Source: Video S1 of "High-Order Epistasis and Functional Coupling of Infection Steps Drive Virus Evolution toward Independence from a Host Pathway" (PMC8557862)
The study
The author examines poliovirus mutations that arose during adaptation to cells lacking the host lipid kinase PI4KB, and measures what each mutation does at different steps of infection, in normal and PI4KB-knockout human rhabdomyosarcoma (RD) cells.

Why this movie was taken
It follows infection over time in RD(WT) cells, which have PI4KB. Cells received poliovirus pseudovirus at an MOI of 10; its genome carries EGFP in place of the capsid genes, so green reports viral replication in an infected cell. Phase-contrast (grey) and EGFP (green) are overlaid. Four panels: WT virus (top left), 3A-R54W (top right), 2B-F17L+3A-R54W (bottom left), 2B-F17L,Q20H+3A-R54W (bottom right). Methods state imaging every 15 min for 24 h at 37°C; the printed clock, apparently h:min, runs 00:00 to 23:44. Each panel has a scale bar, but its value is not clearly legible.

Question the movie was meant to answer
When does EGFP appear in cells infected with each virus, in how many cells, and do the viruses differ?

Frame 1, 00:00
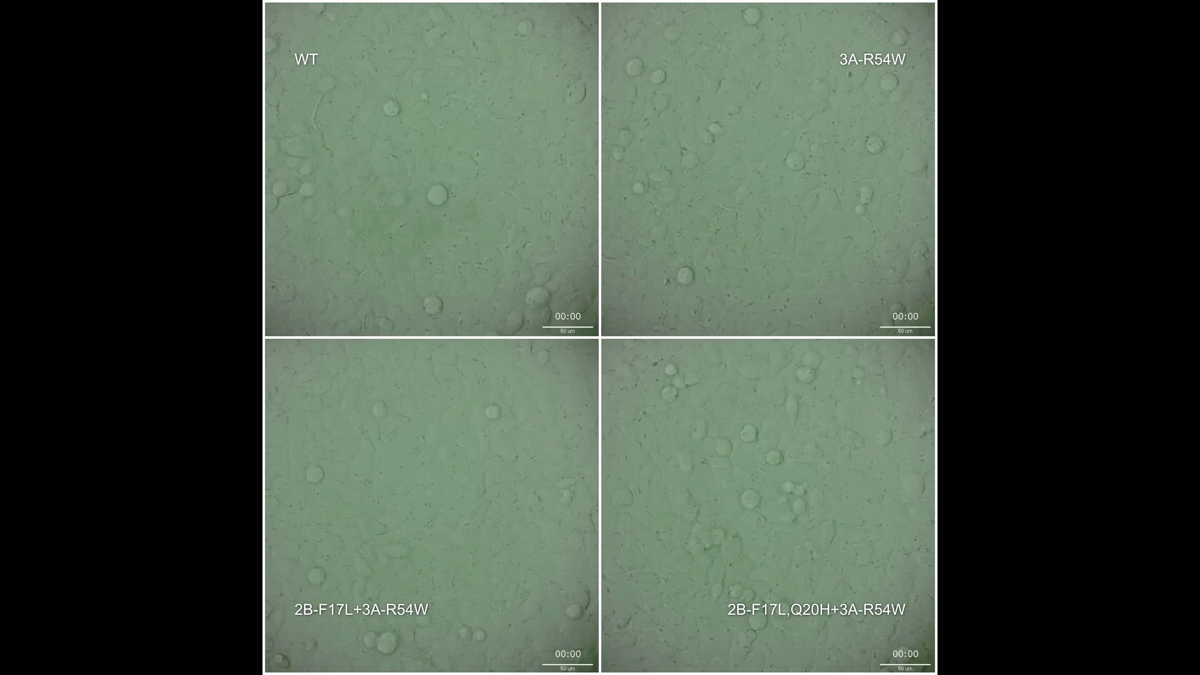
Four monolayers of human RD cells have been exposed to poliovirus pseudoviruses that can replicate but, lacking capsid genes, cannot make new particles and spread. Each infection should therefore be a single round, and at MOI 10 most cells could receive a genome.

From other work, poliovirus enters through CD155 and releases its RNA, which ribosomes translate into a polyprotein. Viral 2B and 3A help remodel host membranes into replication organelles. PI4KB supplies these with PI4P, which draws in OSBP to deliver cholesterol. Copied RNA is translated in turn, so EGFP should become visible only once replication has amplified the templates. With PI4KB present, the movie asks whether the 3A and 2B changes alter when, and in how many cells, that happens.

No cell in any panel yet stands out with EGFP; the diffuse signal crosses cell borders and is background. This fits genomes still entering or too few to yield detectable reporter. Most cells lie flat and faintly outlined, with scattered round ones in every panel, including a cluster in the 2B-F17L,Q20H+3A-R54W close-up. These are probably dividing, loosely attached or dying cells; rounding without EGFP this early is poor evidence of viral damage, and it sets the baseline for judging later rounding.

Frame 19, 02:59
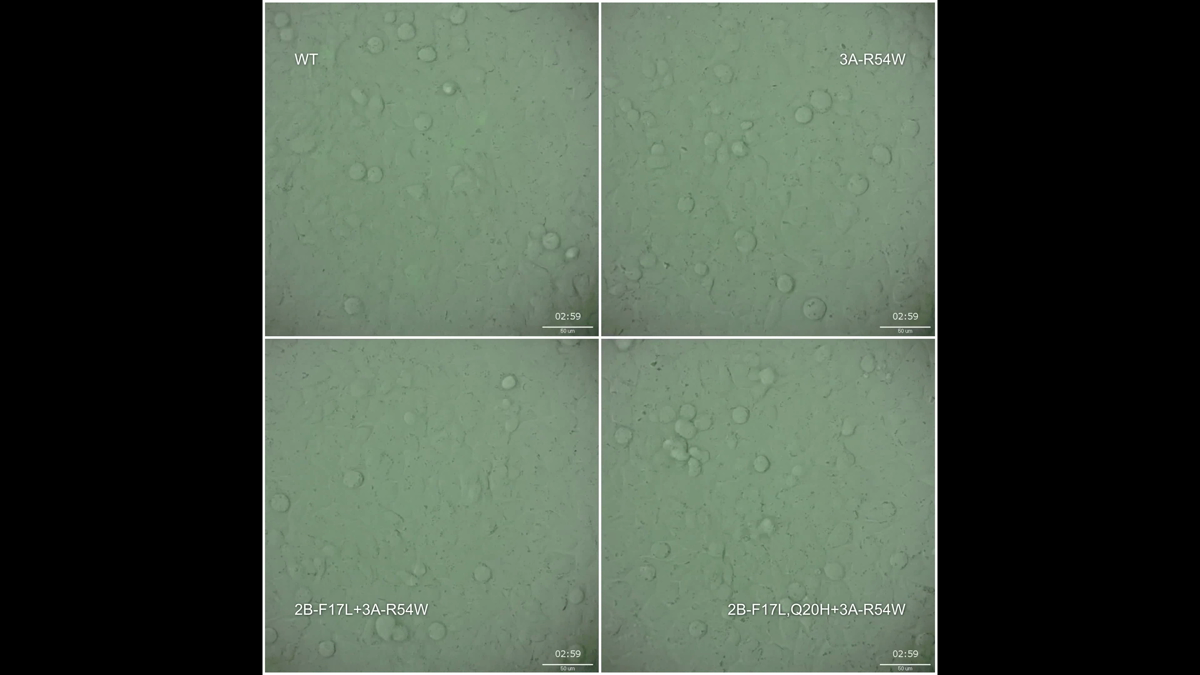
The WT genomes may just be reaching the point where replication has made enough template for visible EGFP. At about 3 h, one or two flat cells in the WT monolayer look slightly brighter than their neighbours. The signal is barely above background and was not evident half an hour earlier, so it needs to persist and brighten before it counts as onset. No cell stands out in the three mutant panels, but so faint a lead cannot yet separate the viruses. Most of this interval is therefore a silent phase, probably entry, first translation and the building of replication organelles.

The monolayers are otherwise still behaving like growing cells. Individual cells round up and then flatten or give way to close pairs within an hour or so; a large round WT cell, for example, is gone by 00:44. This turnover favours mitosis for many of the early round cells, and no panel shows widespread virus-induced rounding.

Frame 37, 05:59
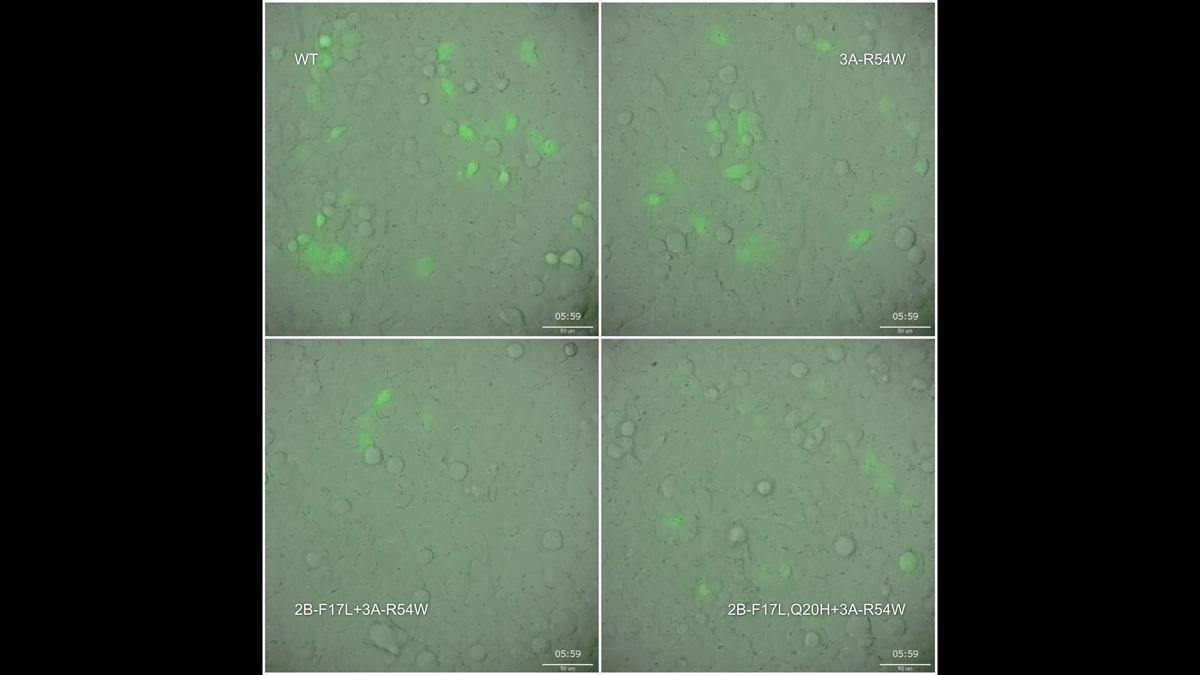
Replication has now crossed the EGFP threshold in all four infections, but at different times. The faint WT lead at 3 h was real: several WT cells are distinct by 03:14, and roughly twenty glow by 05:59. A few 3A-R54W cells are faint at 03:29, only 15 min behind, and clear by 03:59, reaching about a dozen. 2B-F17L+3A-R54W first shows in a single cell at 04:14 to 04:29 and reaches only four or five; 2B-F17L,Q20H+3A-R54W starts at about 04:44 to 04:59 but already has about ten, most of them dim. With PI4KB present, the 2B changes therefore seem to add delay, perhaps through slower organelle building, although less efficient entry or unequal dose could look similar.

Onset is staggered even within one virus, and most cells remain dark despite MOI 10. Cells probably differ in when their first genome starts copying, and many genomes may fail.

Early WT cells contract from flat to compact, angular shapes within about an hour of lighting up, probably early virus-induced damage. Dark round cells still come and go, consistent with division.

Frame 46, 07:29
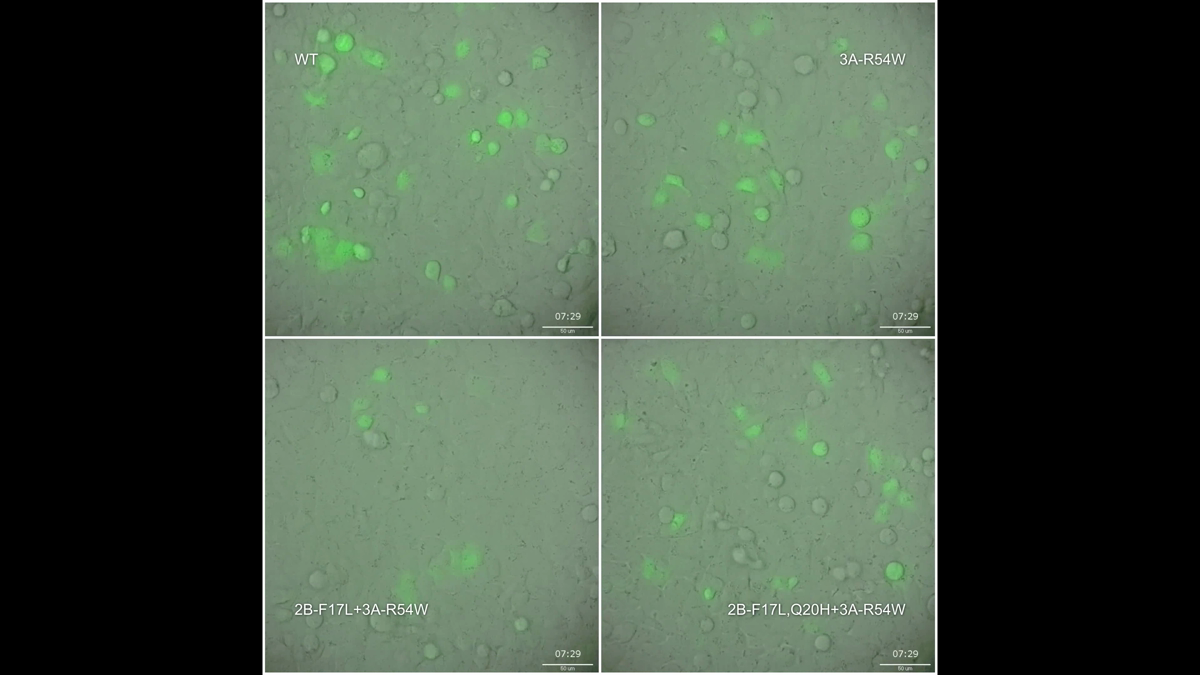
Replication keeps crossing the EGFP threshold in new cells, and the gap between the two 2B viruses widens. By 07:29 2B-F17L,Q20H+3A-R54W has risen from about ten to nearly twenty EGFP-positive cells, close to 3A-R54W, while 2B-F17L+3A-R54W has fewer than ten; WT still leads with somewhat under thirty. A simple shared delay therefore does not describe both 2B viruses: Q20H may offset a cost of F17L in cells with PI4KB, though one field each cannot exclude differences in dose or cell density.

Without capsid genes, these late starters are probably slow first-round infections rather than spread.

Infected cells also lose their flat shape quickly. One WT cell stays flat until 06:44 and is compact by 06:59; two neighbouring 3A-R54W cells become bright spheres by 07:14. Viral proteases probably weaken their cytoskeleton and adhesion. Rounding itself concentrates EGFP in the light path, so their brightening overstates new synthesis.

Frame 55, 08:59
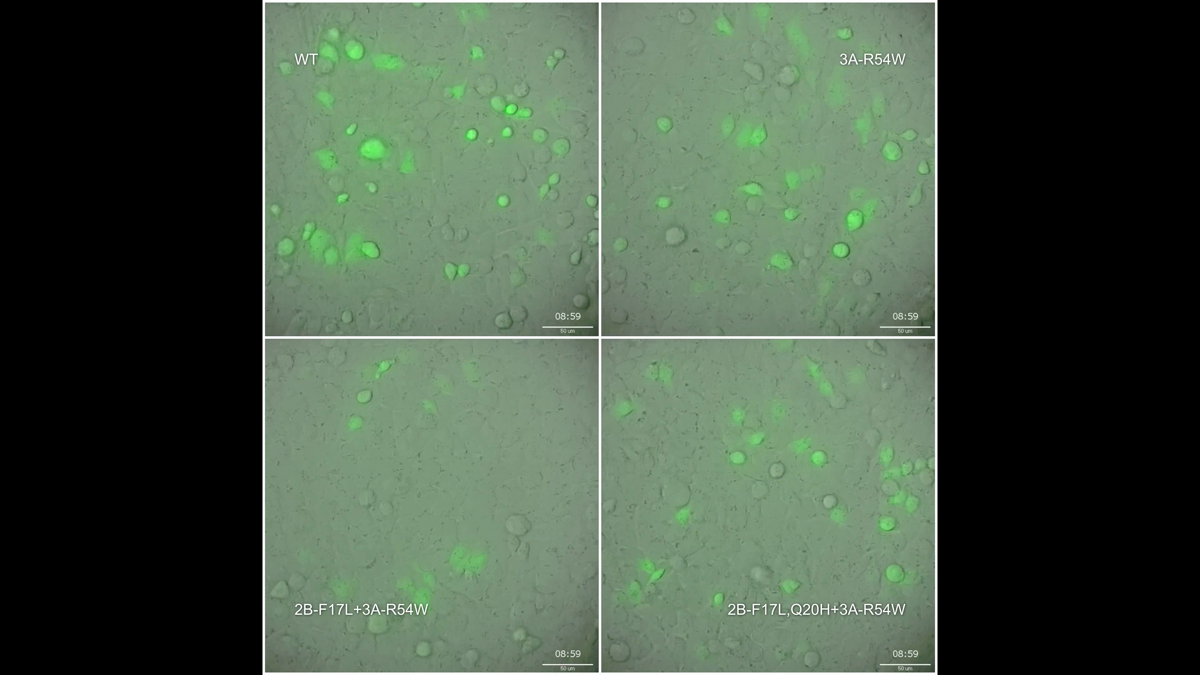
Viral replication is now in its steep phase in individual cells, while late infections keep crossing the threshold. The clearest case is a very large round WT cell that is near background at 07:29, faint by 07:59, plain by 08:14 and among the brightest at 08:59. Its total EGFP roughly doubles between 08:14 and 08:59, and it was already rounded when EGFP appeared, so rounding alone cannot explain its rise, although it contracts again after 08:29. New RNA feeding further translation probably drives this surge.

WT leads with roughly thirty-five positive cells; 3A-R54W and 2B-F17L,Q20H+3A-R54W each have about twenty-five. The Q20H virus thus keeps pace with 3A-R54W, while 2B-F17L+3A-R54W gains only a few faint cells and stays near ten. Its earliest positive cells contract only between about 07:59 and 08:59, some four hours after first light in the oldest, and one patch stays flat throughout, so damage lags too.

Elsewhere infected cells keep rounding: a flat 3A-R54W cell becomes compact between 08:29 and 08:59, and several WT cells persist as small, bright spheres, unlike transient mitotic rounding.

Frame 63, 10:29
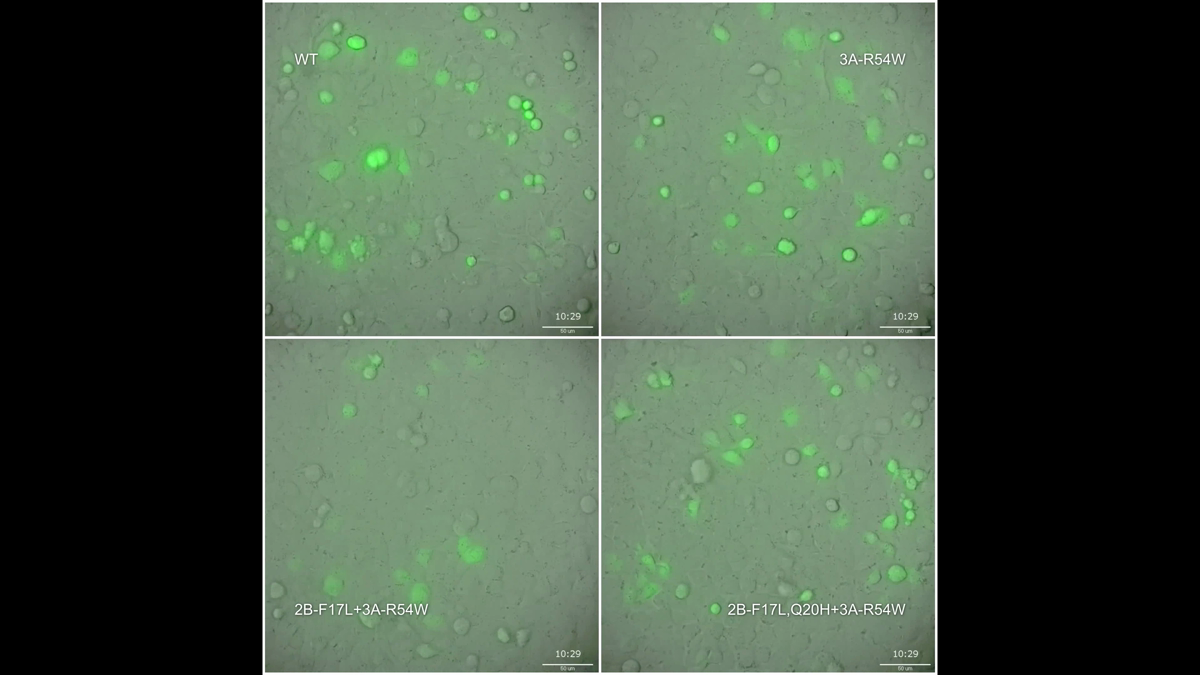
In the WT monolayer, infection has reached terminal damage, and some cells are losing EGFP. One bright WT sphere is intact at 09:29, ragged and dimmer at 09:44, and by 10:29 only a faint remnant. A smaller cell blebs and fades by 09:44, and a cell in the dense cluster sheds blebs by 10:14. EGFP is stable over hours, so so fast a loss probably means the plasma membrane ruptured and let it leak out. Other bright WT cells vanish without a visible remnant and may have detached instead. From other work, poliovirus kills cells by lytic, necrosis-like death.

The WT count therefore plateaus slightly above thirty and no longer equals cumulative infections. 3A-R54W stays near twenty-five and the Q20H virus at twenty-five to thirty, with less obvious EGFP loss.

2B-F17L+3A-R54W has only about a dozen positive cells, but its flat patch contracts into compact lobes by 10:14, so damage there was delayed, not absent.

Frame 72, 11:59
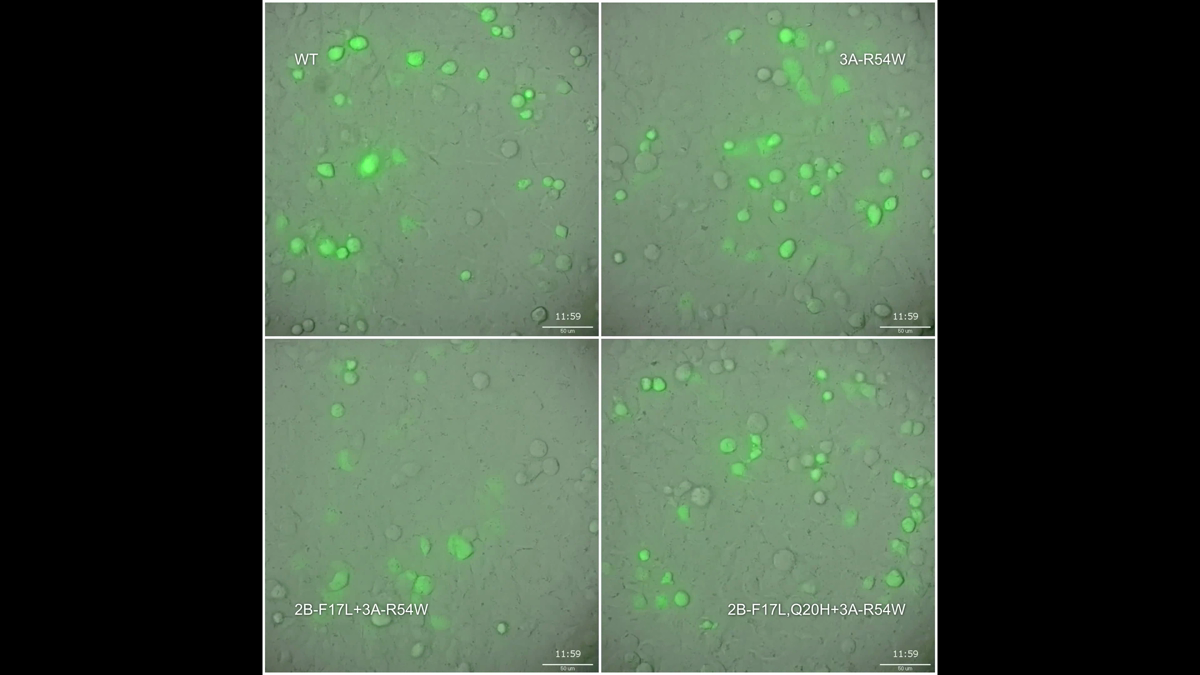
Infected cells are mostly rounding up now, in the mutant panels as well as WT. A flat WT cell beside the giant bright one contracts between 11:00 and 11:30 into a compact, much brighter body. Flat patches of 3A-R54W and Q20H-virus cells also resolve into small spheres, probably as viral proteases undo adhesion and cytoskeleton.

The ragged WT cluster smooths into round, still bright cells by 11:30. The blebbing I grouped with terminal damage can therefore be survived for at least an hour without losing EGFP. Rupture probably remains the fate of some: one cell in the bright WT column is ragged and dim by 11:30. The first clear loss outside WT also comes now: a bright 3A-R54W sphere, intact at 11:00, is blebbed and paler at 11:15 and only a faint remnant at 11:30, which fits leakage through a ruptured membrane better than detachment.

3A-R54W and the Q20H virus now have about thirty positive cells, level with WT, whose count is held down by losses. 2B-F17L+3A-R54W is still lowest, at under twenty, but cells still light up at around 11 h, so its late starts continue.

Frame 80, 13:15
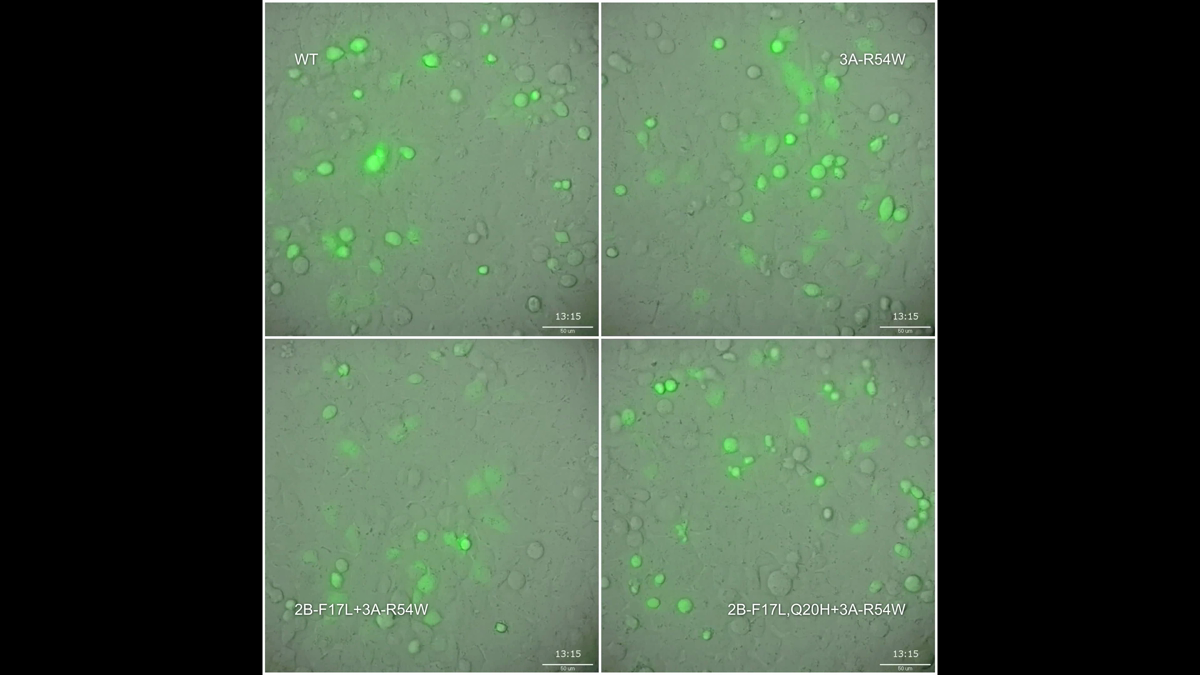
Lysis recurs in 3A-R54W. A large, bright oval cell is intact at 12:29, ragged and dimmer at 12:44, and by 12:59 only a nearly EGFP-free remnant. Because a remnant stays behind, detachment cannot explain this loss; its plasma membrane probably ruptured and released EGFP. In the Q20H virus, one dim cell breaks into pale fragments by 13:15, while another turns ragged but keeps its EGFP. In WT, a very bright cell at the upper edge is still present at 12:59 and gone 15 min later, without a clear remnant. New infections still offset such deaths: WT, 3A-R54W and the Q20H virus each hold near thirty.

2B-F17L+3A-R54W is still on its rising phase: several more flat cells become faintly positive, bringing it above twenty, though its brightest patch shrinks to a small sphere by 12:59. F17L with R54W therefore delays many infections rather than blocking them outright. These starts came without any possible spread, so slow establishment of replication fits best.

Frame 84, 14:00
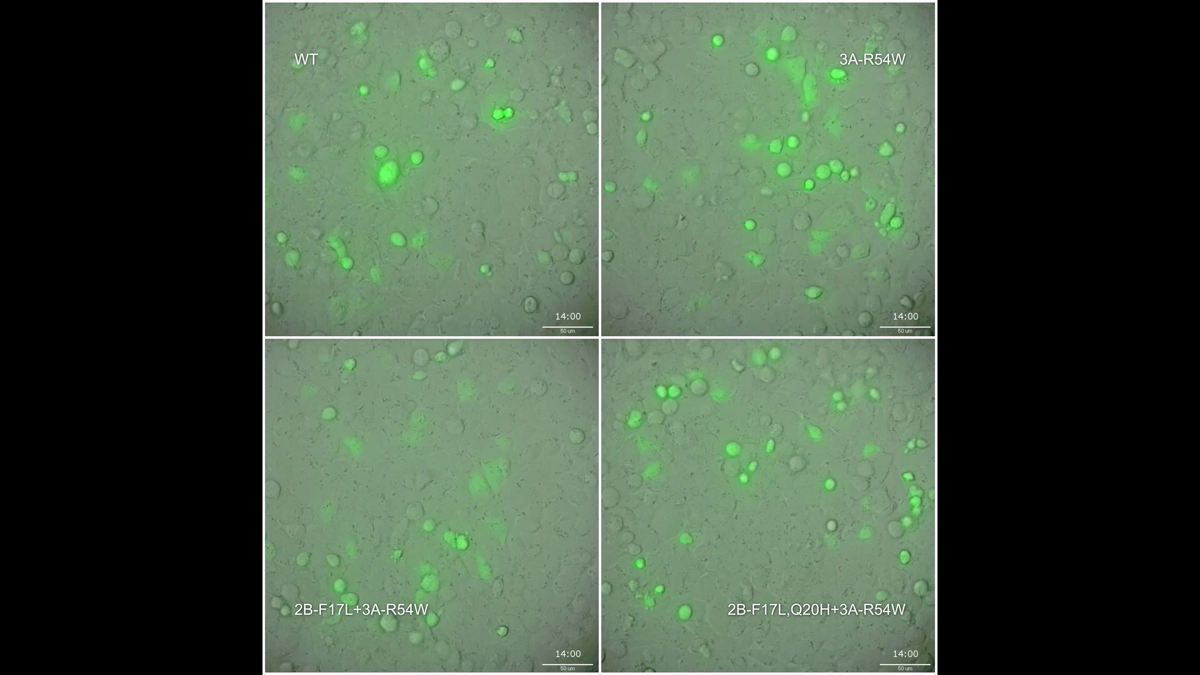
In WT, infected cells are now dying faster than new ones light up. A compact cell at the upper edge turns ragged and dim by 14:00, and a small isolated sphere blebs and loses EGFP after 13:44, as expected if membranes rupture. A cell beside the giant one shrinks to a small sphere by 13:44 and is gone at 14:00 without an obvious remnant, so detachment remains possible. Another still-intact cell contracts and brightens, probably concentrating EGFP before its own death. WT falls to about twenty-five.

In 3A-R54W, a bright oval cell and its neighbour become ragged and blebbed, but this panel and the Q20H virus still hold near thirty. In the Q20H virus, the ragged cell that kept EGFP at 13:15 is compact again by 13:44, so its blebbing was survived, while the fragmented one stays pale.

2B-F17L+3A-R54W, with a flat pair brightening as replication continues late, has twenty to thirty positive cells depending on how many faint ones are included. It has therefore drawn level with WT.

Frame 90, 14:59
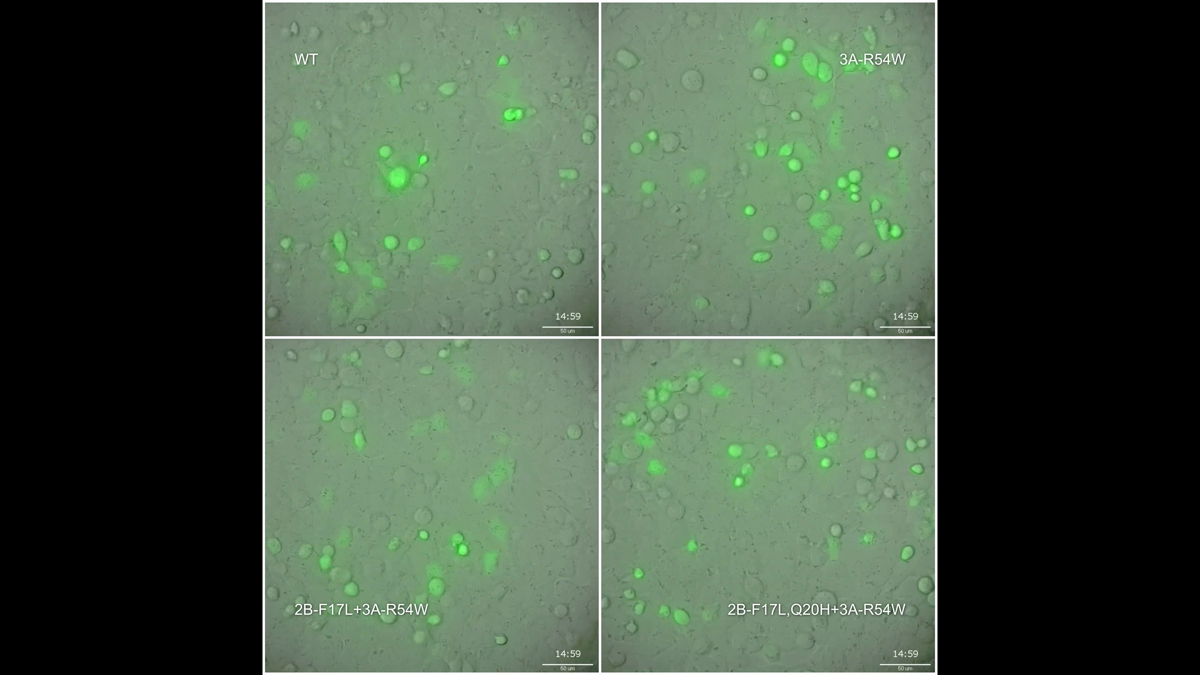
Cell death is now plain in the Q20H-virus monolayer, and the mutant infections are moving into late damage. Its bright chain of cells at the right edge breaks up between 14:14 and 14:59 to a faint, ragged remnant, probably by a mix of rupture and detachment, and a pair of intact spheres turns lobed and dimmer. The count slips to thirty or a little below.

In 3A-R54W, an oval cell is bright at 14:44 and dim and irregular by 14:59, a drop that fits membrane rupture. Two spheres bleb by 14:14, and probably only one remains as a compact body. Other blebbed cells, including an oval one near the right edge, smooth out and keep EGFP, so blebbing alone does not mark the moment of death. Flat cells still contract and brighten, holding the count near thirty.

EGFP loss now reaches 2B-F17L+3A-R54W as well: a small bright sphere, intact at 14:14, is ragged at 14:30 and a pale remnant by 14:44, about ten hours after this virus first showed. One of its flat cells compacts, but its large pair remains spread. WT drops to the low twenties as a ragged cell fades and a small sphere vanishes, though faint flat cells still light up; 2B-F17L+3A-R54W now equals it.

